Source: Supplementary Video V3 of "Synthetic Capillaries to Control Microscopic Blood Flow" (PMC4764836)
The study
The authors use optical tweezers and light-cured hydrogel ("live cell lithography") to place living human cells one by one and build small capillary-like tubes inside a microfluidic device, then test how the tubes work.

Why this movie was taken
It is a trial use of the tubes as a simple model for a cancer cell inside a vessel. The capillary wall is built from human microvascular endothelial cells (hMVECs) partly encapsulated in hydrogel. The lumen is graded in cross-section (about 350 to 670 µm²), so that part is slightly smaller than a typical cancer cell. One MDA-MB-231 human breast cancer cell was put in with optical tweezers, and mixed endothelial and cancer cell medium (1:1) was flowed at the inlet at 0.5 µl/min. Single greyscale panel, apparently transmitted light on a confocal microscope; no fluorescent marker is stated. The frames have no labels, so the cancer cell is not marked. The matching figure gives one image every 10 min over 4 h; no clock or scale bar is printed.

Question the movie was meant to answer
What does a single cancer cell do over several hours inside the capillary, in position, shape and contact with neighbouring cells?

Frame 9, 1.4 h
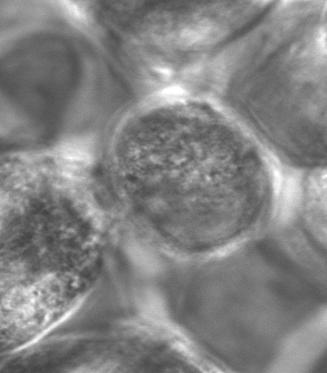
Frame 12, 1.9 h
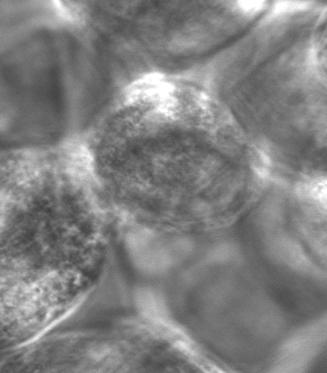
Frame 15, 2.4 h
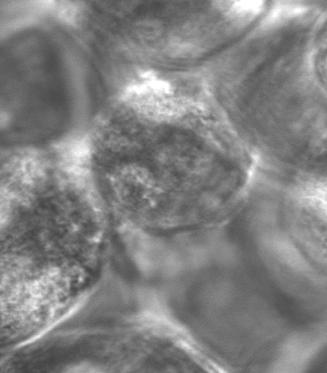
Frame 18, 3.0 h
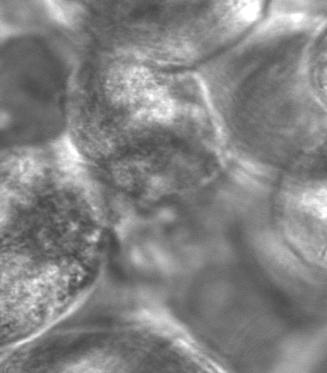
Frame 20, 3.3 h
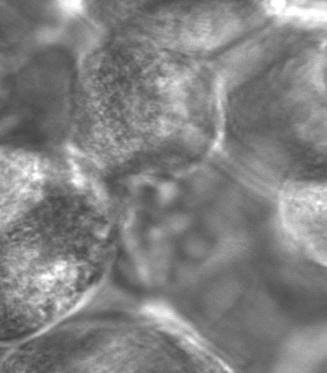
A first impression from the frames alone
A dark arc stays almost fixed while the cell is drawn past it, as if over a lip or through a neck. Seen: from about 1.7 to 3.1 h a dark arc divides a bright, coarse front from a smoother rear. It keeps nearly the same place in the field while the rear compartment shrinks from about half the cell to a thin lens (3.1 h). It is almost gone at 3.3 h, and the cell is round with a sharp rim at 3.5 h. The arc runs edge to edge and ends at the cell's pinned corner, which a nucleus would not obviously do. The notes read it as perhaps the nuclear border. Inference: it may be the edge of a gel ledge, a neck between compartments or an overlapping wall cell, with the cell transferred past it over more than an hour and then rounding on release. That would be slow passage through a constriction in the model. Alternatives are a held-back nucleus, a contractile cortical ring, or two overlapping cells.

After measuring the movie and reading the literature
Dark arc is probably a blurred neighbouring cell
In one film of one cancer cell, a dark curved line that seems to cut the cell in two stays with the surroundings while the cell moves, and is most likely the blurred rim of a neighbouring cell seen through it, although no image stack exists to prove that.

This concerns one cancer cell in one film, and the deciding test, a z-stack with membrane and nuclear dyes, cannot be run. 

The cell moves against the flow inside a small tube of endothelial cells. A dark arc crosses it in frames 11-19, and the first reader proposed that the cell was drawn past a lip or neck.

The arc is real and does not travel with the cell. After registration it stays near y=133-147 while the rear edge goes from 233 to 178. In 19 of 19 frame pairs with a clear rear movement, the arc patch matches better when held fixed to the field than when moved with the rear edge (median r 0.83 against -0.03). The pairs share eight frames and are not independent. This weakens the nuclear reading, though a nucleus held still is possible.

Squeezing is not supported. By eye, the cell is wider at the arc than ahead of it in 5 of 6 frames. The supposed pinned corner moves about 40 px. The arc's loss at frame 20 coincides with a jump of the field, so release cannot be read from it.

What is the fixed edge? Before the cell arrived, a smooth unsharp disc lay there with a dark rim under a bright gap. That early scene resembles the arc scene in 8 of 8 frames (r 0.75-0.89), but only after a shift of 8-20 px; unshifted it does no better than chance offsets. The shift appears abruptly at frame 11, the match fails in frame 9, and in frames 8-10 the cell's own front lies on the rim, so continuity is not proven. In favour, the upper-right wall drifts in the same direction, a blurred crescent at lower left stays in place, and a round vesicular body is seen there after the cell leaves. Their identity as one cell is inferred.

The tube is built in three stacked layers and was filmed at one height. Overlap of two cells at different depths is thus expected, and the shrinking rear lens would be their region of overlap. I put this at about 65%, a physical lip in z at about 18%, and a nucleus at about 8%. A neighbour could be both blurred rim and lip.

The paper reports motility, adhesion and shape change, and Figure 6 colours both compartments as one cell without noting the arc. Published constriction work that I opened uses defined channels; this film has no demonstrated neck. Nothing biological is left as new.

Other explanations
1. Physical ledge or soft lip in z, with the cell crossing it (about 18%). For: the edge is fixed in the field in 19 of 19 pairs and settles about 16 px lower as the front passes, as a pressed neighbour might. Against: no waist in 5 of 6 frames, no sign of release separable from the field jump, a similar rim before arrival. An overlapping neighbour could itself be the lip, so contact is not excluded; squeezing has no evidence. 
2. Nucleus or internal boundary (about 8%). For: frames 7-10 have a smoother rear region. Against: 19 of 19 pairs favour field-fixed over rear-fixed; granules lie behind the arc in frames 14-15. A nucleus held still while the rest flows past is not excluded. 
3. Cortical ring (about 3%). Against: no furrow. 
4. Other or mixed optical cause, including refraction by the cell's own curved surface or the field and focus changes (about 6%). Left-cell landmark shifts are only about 3 px in frames 12-19.

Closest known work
Nearest opened: PMC4764836, the same film, with motility, adhesion and shape change; what is left is only the note that the arc is field-fixed and probably optical. PMC11338266 (opened): MDA-MB-231 migrating through defined hydrogel channels with labelled nuclei; here neither a neck nor a nuclear label. PMC7156718 (opened): flow-driven transit of MDA-MB-231 and SK-BR-3 through constrictions (6 um narrowest); here movement against flow with no waist. PMC10786721, PMC12402161 (listing only): deformation in constricted channels. One search for this kind of optical overlap found nothing close; that is not evidence of novelty.

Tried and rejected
Free ridge tracer and forced-continuity edge tracker jumped to granules; not used as evidence. Texture thresholds for front and rear failed. Circle fits too unstable to test whether arc and crescent are one outline. The one-sided displacement test of frames 7-10 is replaced by the two-sided scan of a check. Unshifted identity of the early rim and the arc: rejected by; only a shifted match survives. A focus change at frame 20: wall sharpness does not show it, so only a field jump is claimed.

